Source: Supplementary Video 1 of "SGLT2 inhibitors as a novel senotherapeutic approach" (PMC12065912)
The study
The authors review whether SGLT2 inhibitors, a class of antidiabetic drugs, act on senescent cells. In their own experiments they culture human endothelial cells and human cardiomyocytes made from induced pluripotent stem cells (iPSCs), expose them to high glucose or doxorubicin, and measure senescence markers in stained cells.

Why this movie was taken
It shows the living iPSC-derived cardiomyocyte culture used in that work. The cells were either bought as ventricular cardiomyocytes or differentiated from iPSCs made from neonatal male fibroblasts; which source is filmed is not stated, nor is any treatment or the age of the culture. It is a single panel that looks like transmitted light, with no labels; no fluorescent marker or stain is mentioned, and the meaning of the orange-yellow colour is not explained. 55 frames; frame interval, magnification and scale are not given.

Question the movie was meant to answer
What do the cultured cells do over time; is there any movement, and if so where in the field and with what timing?

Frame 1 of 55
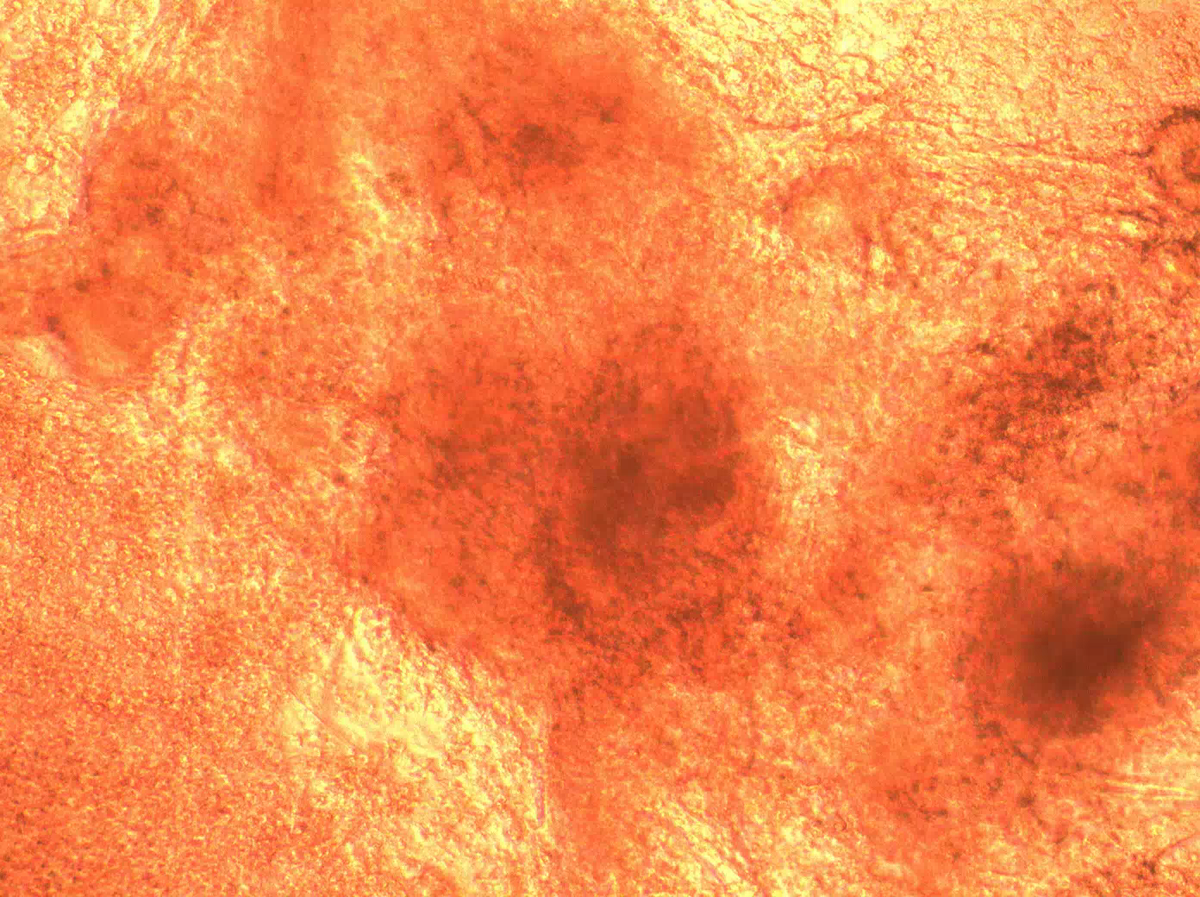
The iPSC-derived cardiomyocytes have grown into a continuous, uneven tissue: dense multilayered mounds, one central and one near the edge, are joined by thick bridges, with thinner, more transparent sheets of cells between them. With no stain mentioned, the contrast is probably light lost to thickness and scatter, so the darkest masses are most likely piled-up cells, perhaps with some dead material; the overall tint may come from the medium or the camera and says nothing about cell type. Fine strands run out of the tissue at the margins, possibly aligned cells or matrix under tension.

In other work, such cells resemble fetal heart muscle and fire spontaneously. Pacemaker-like currents and calcium cycling depolarise the membrane, L-type channels admit calcium, the sarcoplasmic reticulum releases more, and sarcomeres shorten until calcium is pumped away. Gap junctions pass the action potential between neighbours, so a connected sheet can beat as one, while poorly coupled patches keep their own rhythm or are dragged passively.

The movie tests whether this culture contracts, where, and how regularly. One frame cannot show beating, nor the phase of a beat; for now the tissue is confluent and physically connected, a layout that would permit coordinated contraction. Senescence cannot be judged from this view.

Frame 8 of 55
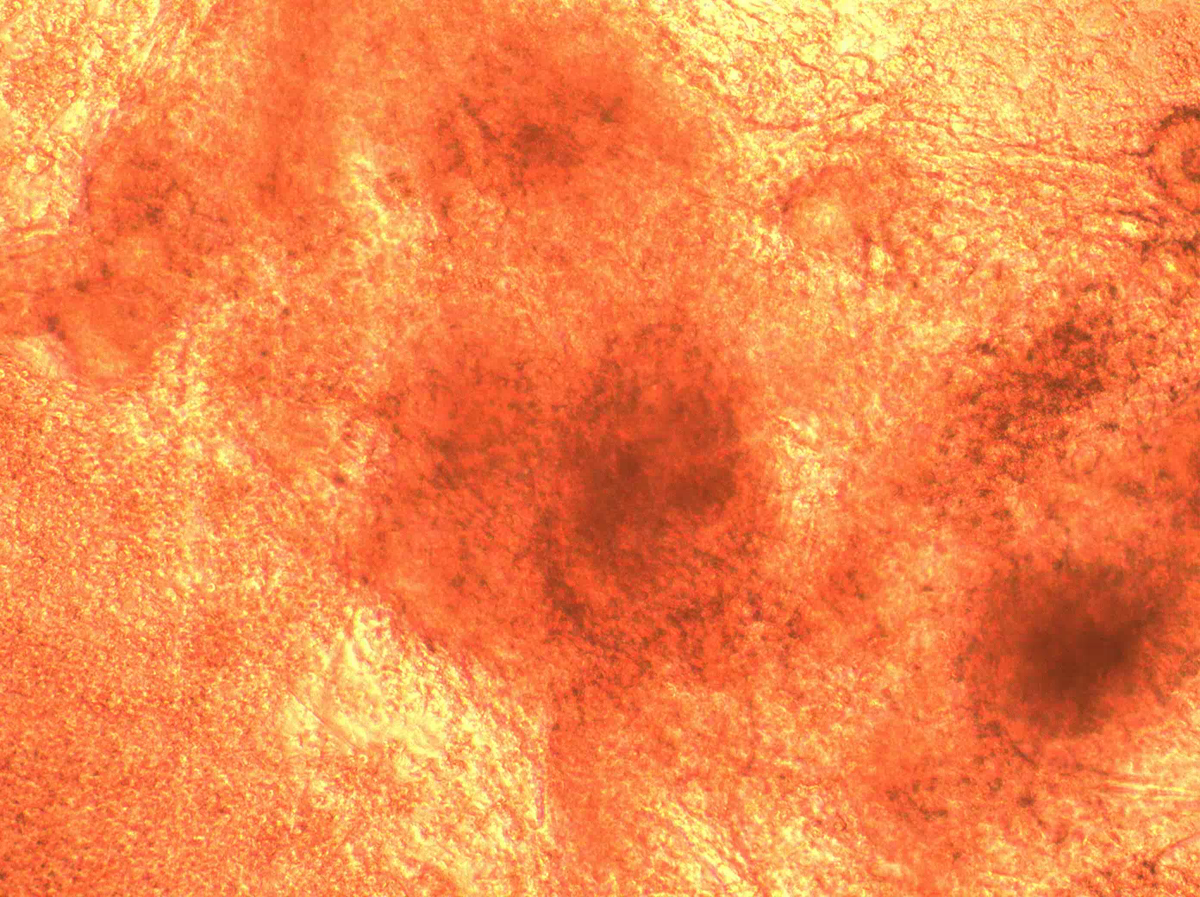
The tissue shows no clear contraction over this interval. The central mound keeps its outline and internal folds, its border with the thin sheet below stays in place, and the bridges and marginal strands neither shorten nor slacken. The fine texture inside the central mound varies slightly, but by no more than the flicker between neighbouring frames and without a consistent direction, so I would not call it a twitch.

The simplest reading is that the cardiomyocytes are between beats: in diastole, cytosolic calcium is low and most cross-bridges are detached, so the connected tissue holds its resting shape. That is an inference, since quiescent cells, or beats too weak to deform such thick tissue, would look the same. Without a frame interval, the length of this pause cannot be converted into a beating rate. It does give a resting reference: a real beat should pull the mound and its neighbours together and then return them to these positions.

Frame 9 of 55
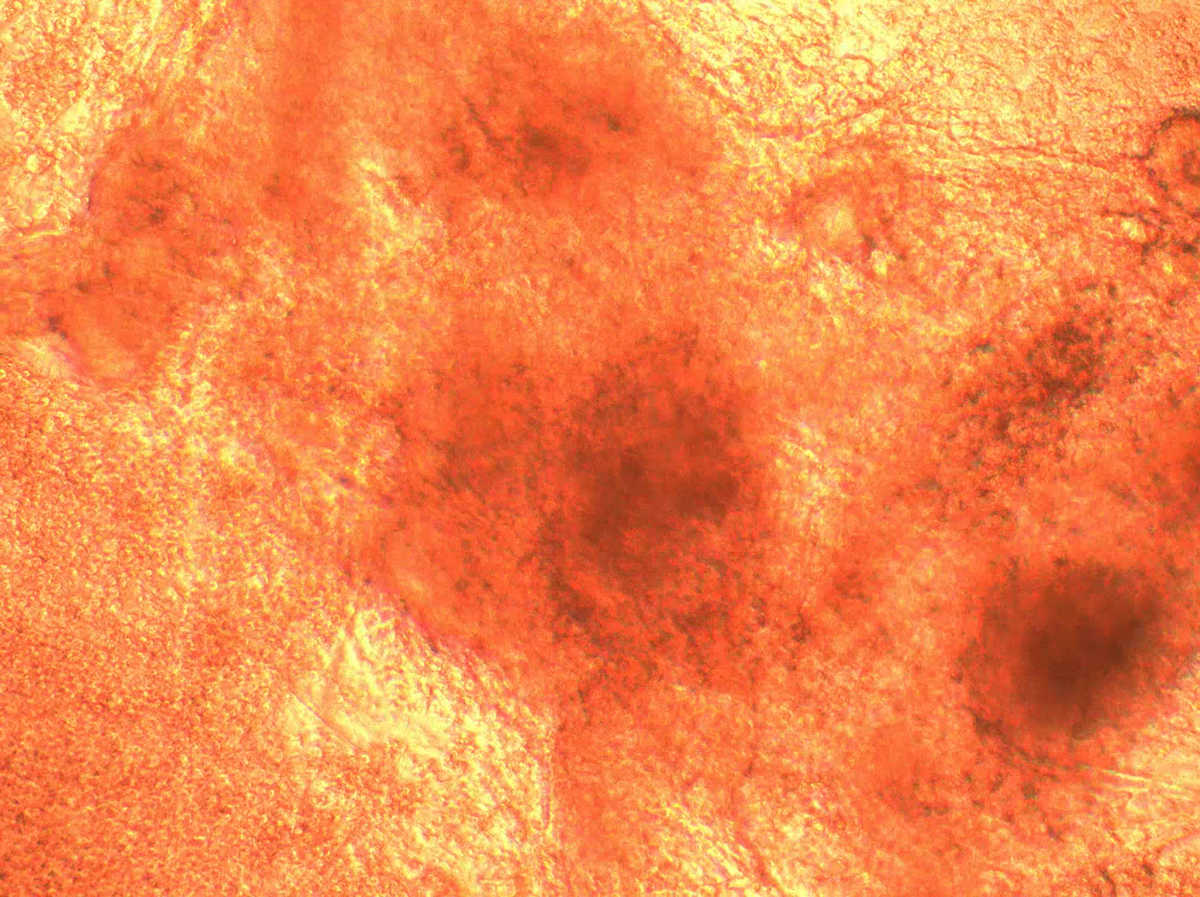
The cardiomyocytes now contract: within a single frame step, the tissue shortens from its resting shape, and it is drawn toward the edge mound. The upper mound's core, the small bright patch beside it and the central mound's lower border all shift toward the edge mound's side. The strand below the edge mound moves up toward it, tissue beyond it moves inward, and the ring-like structure at the margin slides along the edge in its direction. This convergence argues against stage drift, which would carry everything one way. The thin sheet farthest from the mounds hardly moves, so it is either not contracting or more firmly held by the substrate.

This supports the earlier reading of a pause between beats. Probably an action potential has raised calcium and cross-bridges are now cycling. The inward movement around the edge mound suggests that tissue there and in the adjoining bridge is shortening most, while the upper mound may be towed. One step cannot locate the pacemaker, since the stronger or better-anchored side wins a pull whichever side fires first. Softer texture in the mounds may reflect motion blur or tissue leaving focus. A beat still requires relaxation back to rest.

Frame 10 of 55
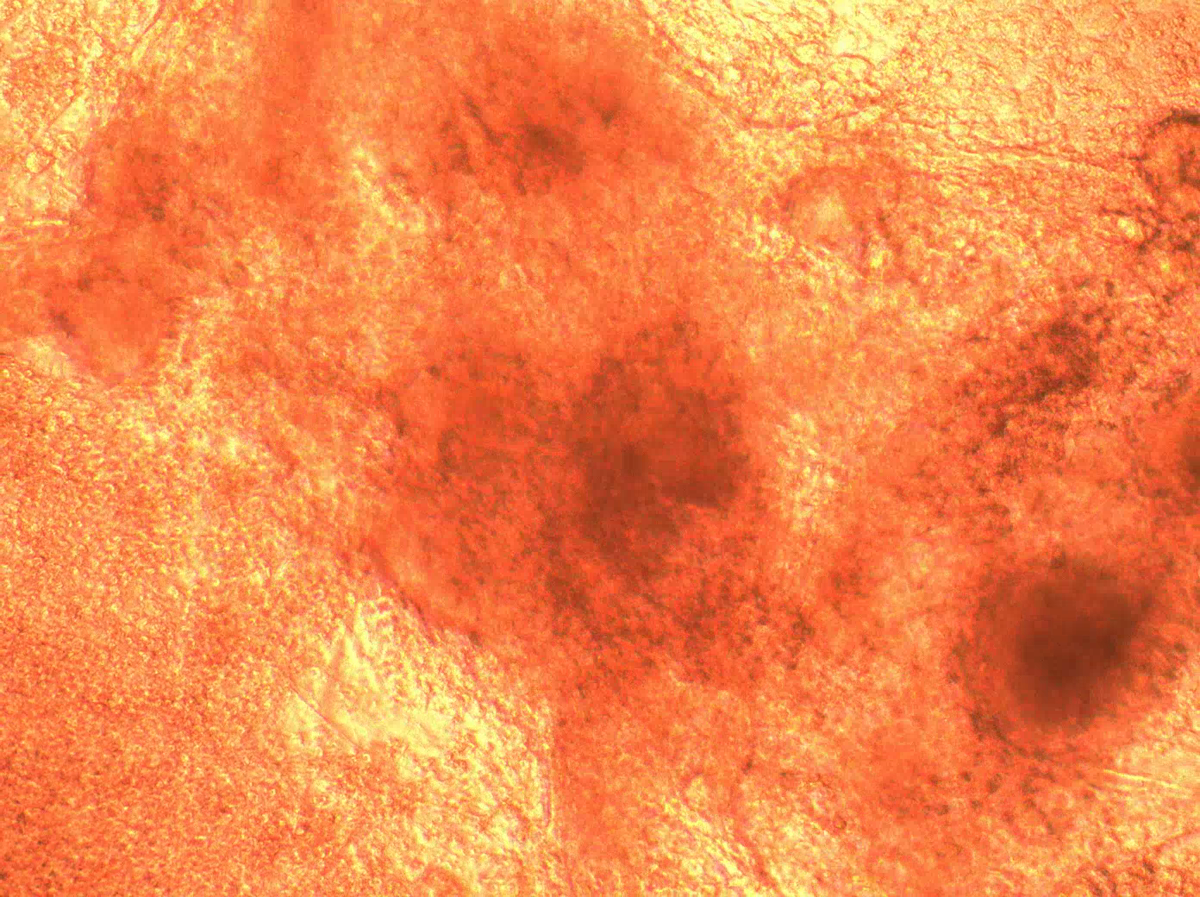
The cardiomyocytes have not relaxed to rest; shortening continues, but the pattern of pull changes. The edge mound now moves toward the central mound, and dark tissue beyond it is drawn into view. The central mound's core, left flank and lower border rise toward the upper mound, the flank most of all. The upper mound's core and the bright patch reverse their previous shift and move back, away from the edge mound; the bright patch passes its resting place. The thin sheet far from the mounds stays nearly still.

The passing of the resting place matters, because simple release from the first pull would only bring the bright patch home. Upper tissue, or tissue beyond it out of view, is therefore probably now pulling actively, with the bridges carrying force between mounds. Calcium is probably still high enough for cross-bridges to cycle. The sequence, first toward the edge mound and then away, could reflect conduction from that side to the upper tissue, or unequal strength and anchorage. In spontaneously beating iPSC-cardiomyocyte sheets studied elsewhere, contraction began at several sites and its order did not always follow that of excitation [PMC7511828], so the mechanics alone cannot map the electrical wave. The contraction spans at least two frame steps.

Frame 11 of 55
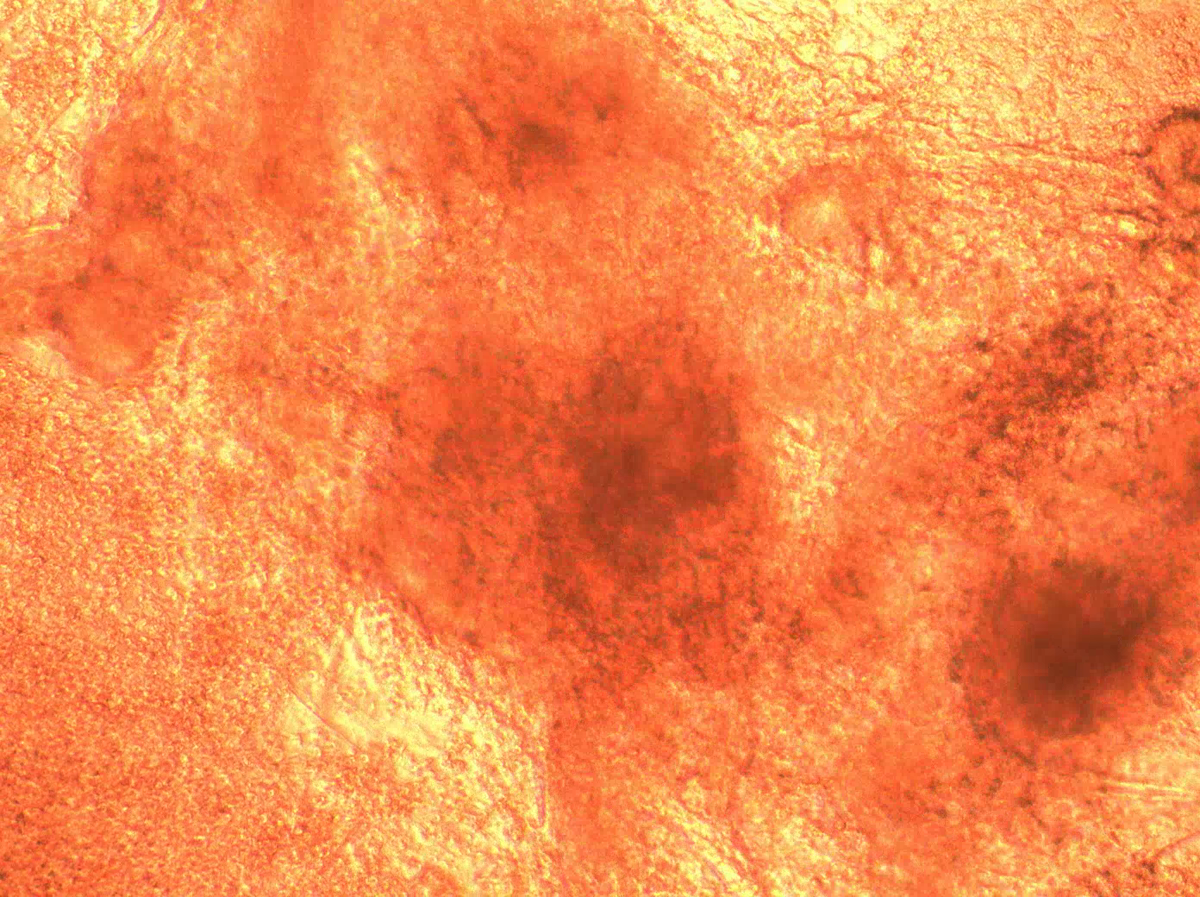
The cardiomyocytes have begun to relax, though not everywhere along the path they took in. The edge mound eases outward and down, the ring-like structure at the margin and the strand below the edge mound move outward, the central mound's left flank and lower border drop, and the dark tissue drawn in beyond the edge mound withdraws for most of its distance. The upper tissue behaves differently: the upper mound's core has now also gone past its resting place, away from the edge mound, and the bright patch lies farther out than before. The distant thin sheet remains almost still.

Probably SERCA and the sodium–calcium exchanger are now lowering cytosolic calcium, cross-bridges are detaching, and stretched matrix and anchored neighbours are recoiling. Because recoil alone would stop at rest, the upper tissue's excursion suggests that some cells there, or beyond the field, are still holding tension while the edge mound lets go. The edge mound's sharper, more ragged core could reflect slower motion or a focus change. For the tissue as a whole, peak shortening fell near the previous frame; recovery is incomplete.

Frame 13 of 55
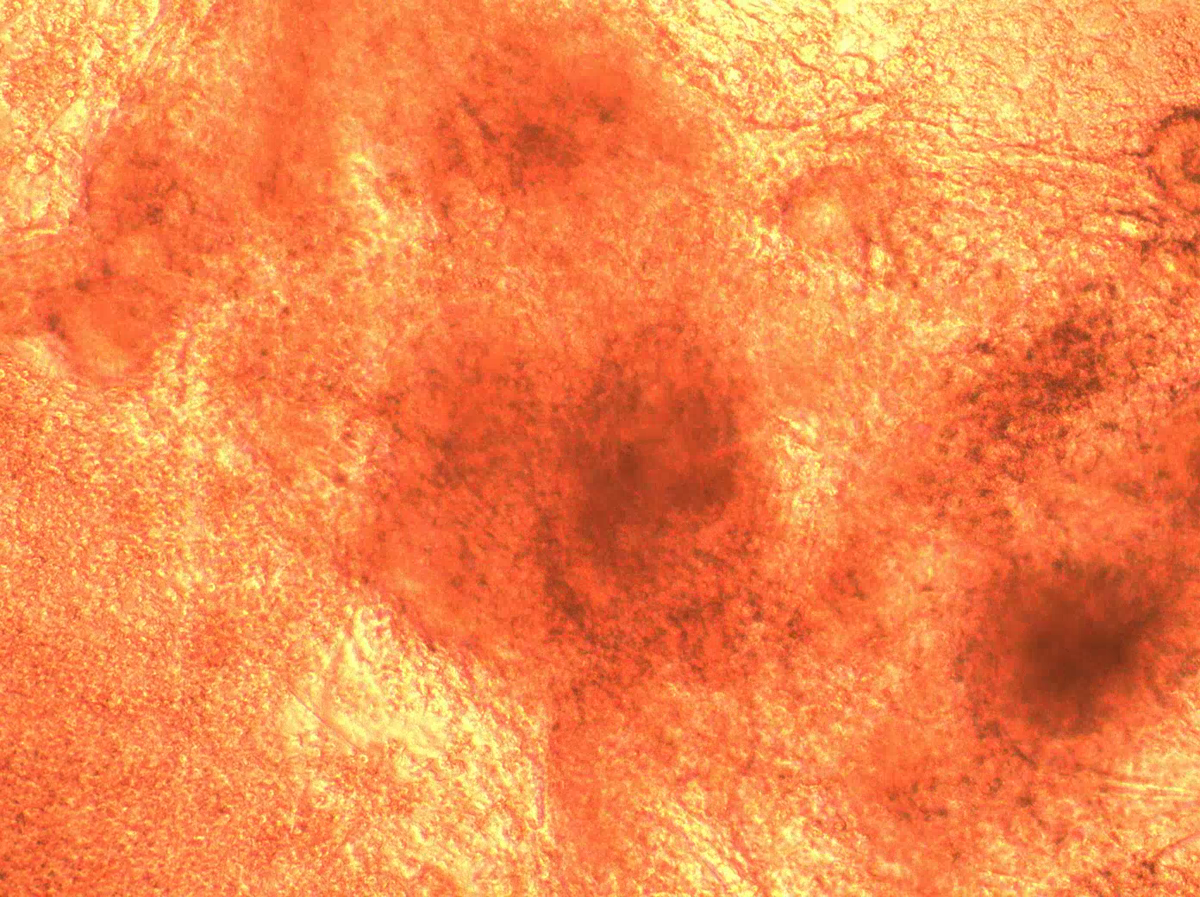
The cardiomyocytes complete most of their relaxation over these two steps, the first carrying the larger share and the second only a slight settling. The central mound's dark core, the streak along its lower side and its border with the thin sheet ease downward, away from the upper mound. The edge mound's core moves slightly outward, and the upper mound and bright patch come back from beyond their resting places. The thick tissue now lies almost exactly where it began.

This fits the tail of a beat: few cross-bridges probably remain attached as calcium is cleared, leaving piled-up cells and matrix to recoil. The streak looks more distinct, which could mean that motion has slowed or that the mound is changing height and refocusing. Shortening took about two frame steps and relaxation about three, the longer relaxation usual in heart muscle. The upper tissue's return to rest shows that its late outward pull was temporary rather than a lasting slip. Only a steady position would confirm full recovery. No second contraction has begun.

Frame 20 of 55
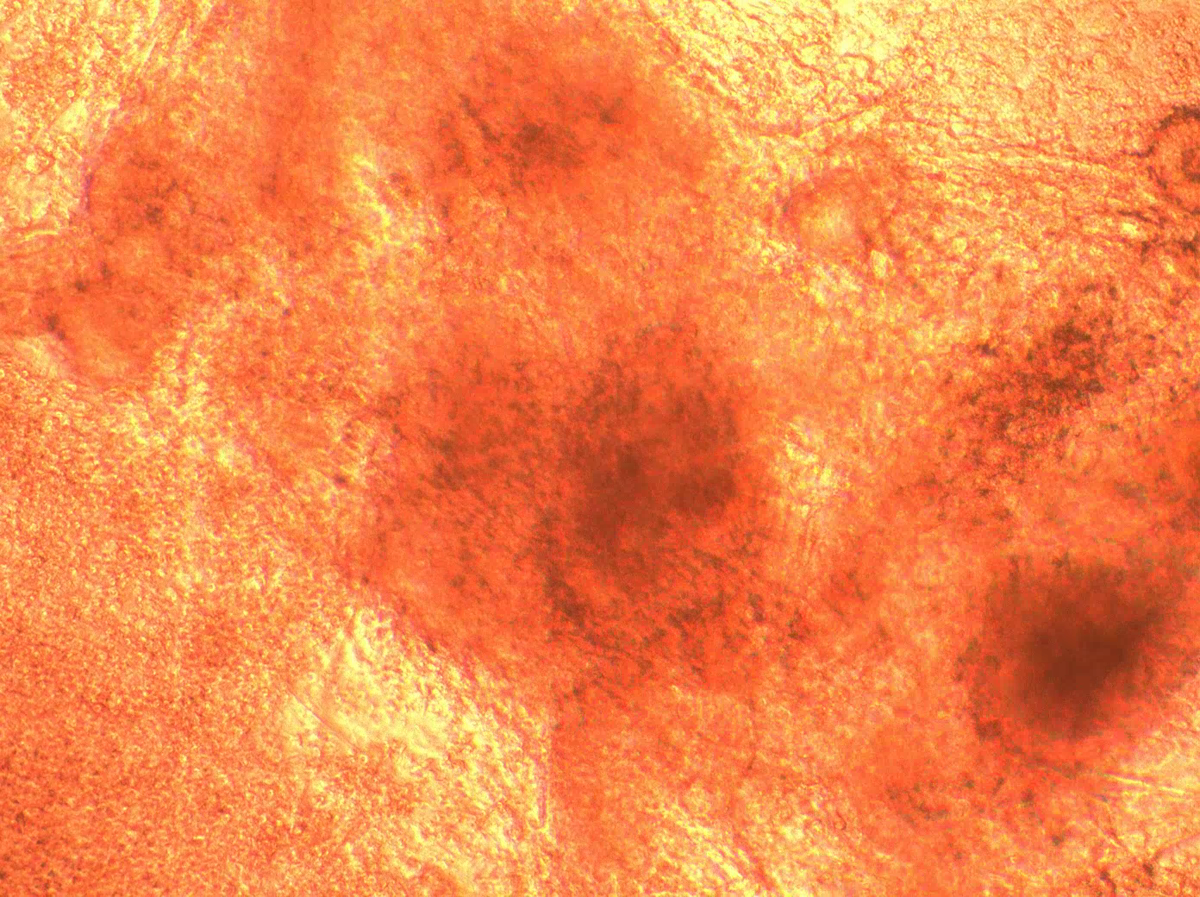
The cardiomyocytes come to rest and stay relaxed for most of this interval, then begin a second, still weak contraction in its last step. Up to frame 19 the mounds, the ring-like structure at the margin and the border with the thin sheet hold their places, which supports the earlier reading that recovery was nearly complete. At frame 20 the upper mound's core and the bright patch shift slightly toward the edge mound, the strand below the edge mound rises toward it, and tissue beyond it starts inward. The distant thin sheet does not move.

The directions match the opening of the first beat, only smaller, so this frame has probably caught the beat sooner after it started. The rest before it was most likely diastole, with cytosolic calcium low, few cross-bridges attached and pacemaker-like currents slowly moving the membrane toward threshold, though none of this is visible. Once again the early pull is toward the edge mound and the tissue under it. Visible onsets at frames 9 and 20 lie eleven steps apart, and rest occupies more of the cycle than movement. Two beats give one interval, too few to establish a rhythm.

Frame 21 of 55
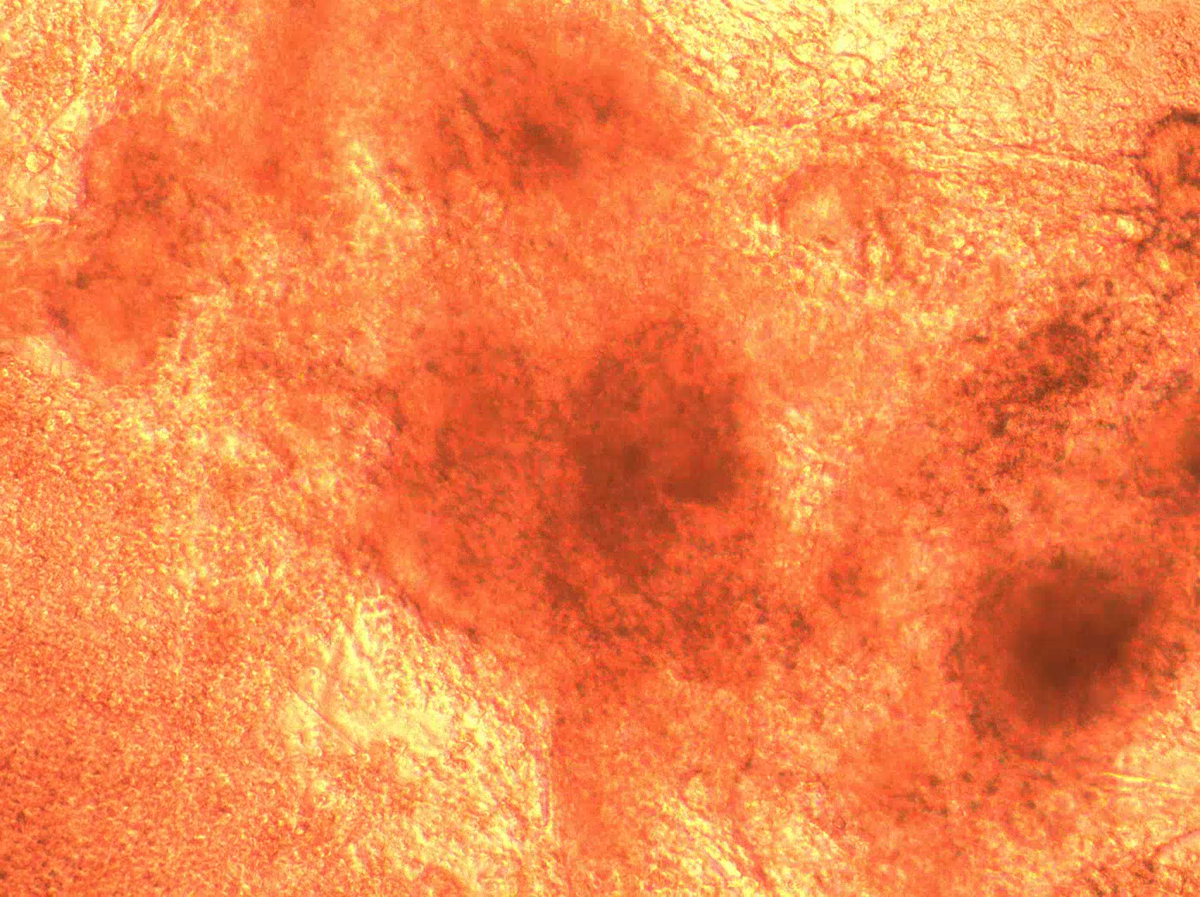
The cardiomyocytes carry the second contraction to large shortening in one frame step. The edge mound's dark core moves toward the central mound and upward, dark tissue from beyond it is again pulled into view, and the central mound's core, left flank and lower border rise. The upper mound's core and the bright patch reverse their small early shift and move back, away from the edge mound, the bright patch well past its resting place. The tissue near the opposite margin is drawn toward the central mound too. The distant thin sheet again stays nearly still.

The same order has now appeared twice: a first pull toward the edge mound, then a wider contraction in which the upper and central tissue draws away from it. A repeat makes chance or focus change an unlikely explanation, and suggests that the same tissue contracts against the same anchors each time. Probably calcium release and cross-bridge cycling have now engaged most of the thick tissue. Whether the order reflects conduction from the edge mound's side or uneven strength cannot be told, and the pacemaker site remains unknown. One interval fits spontaneous rhythmic beating without proving regularity.

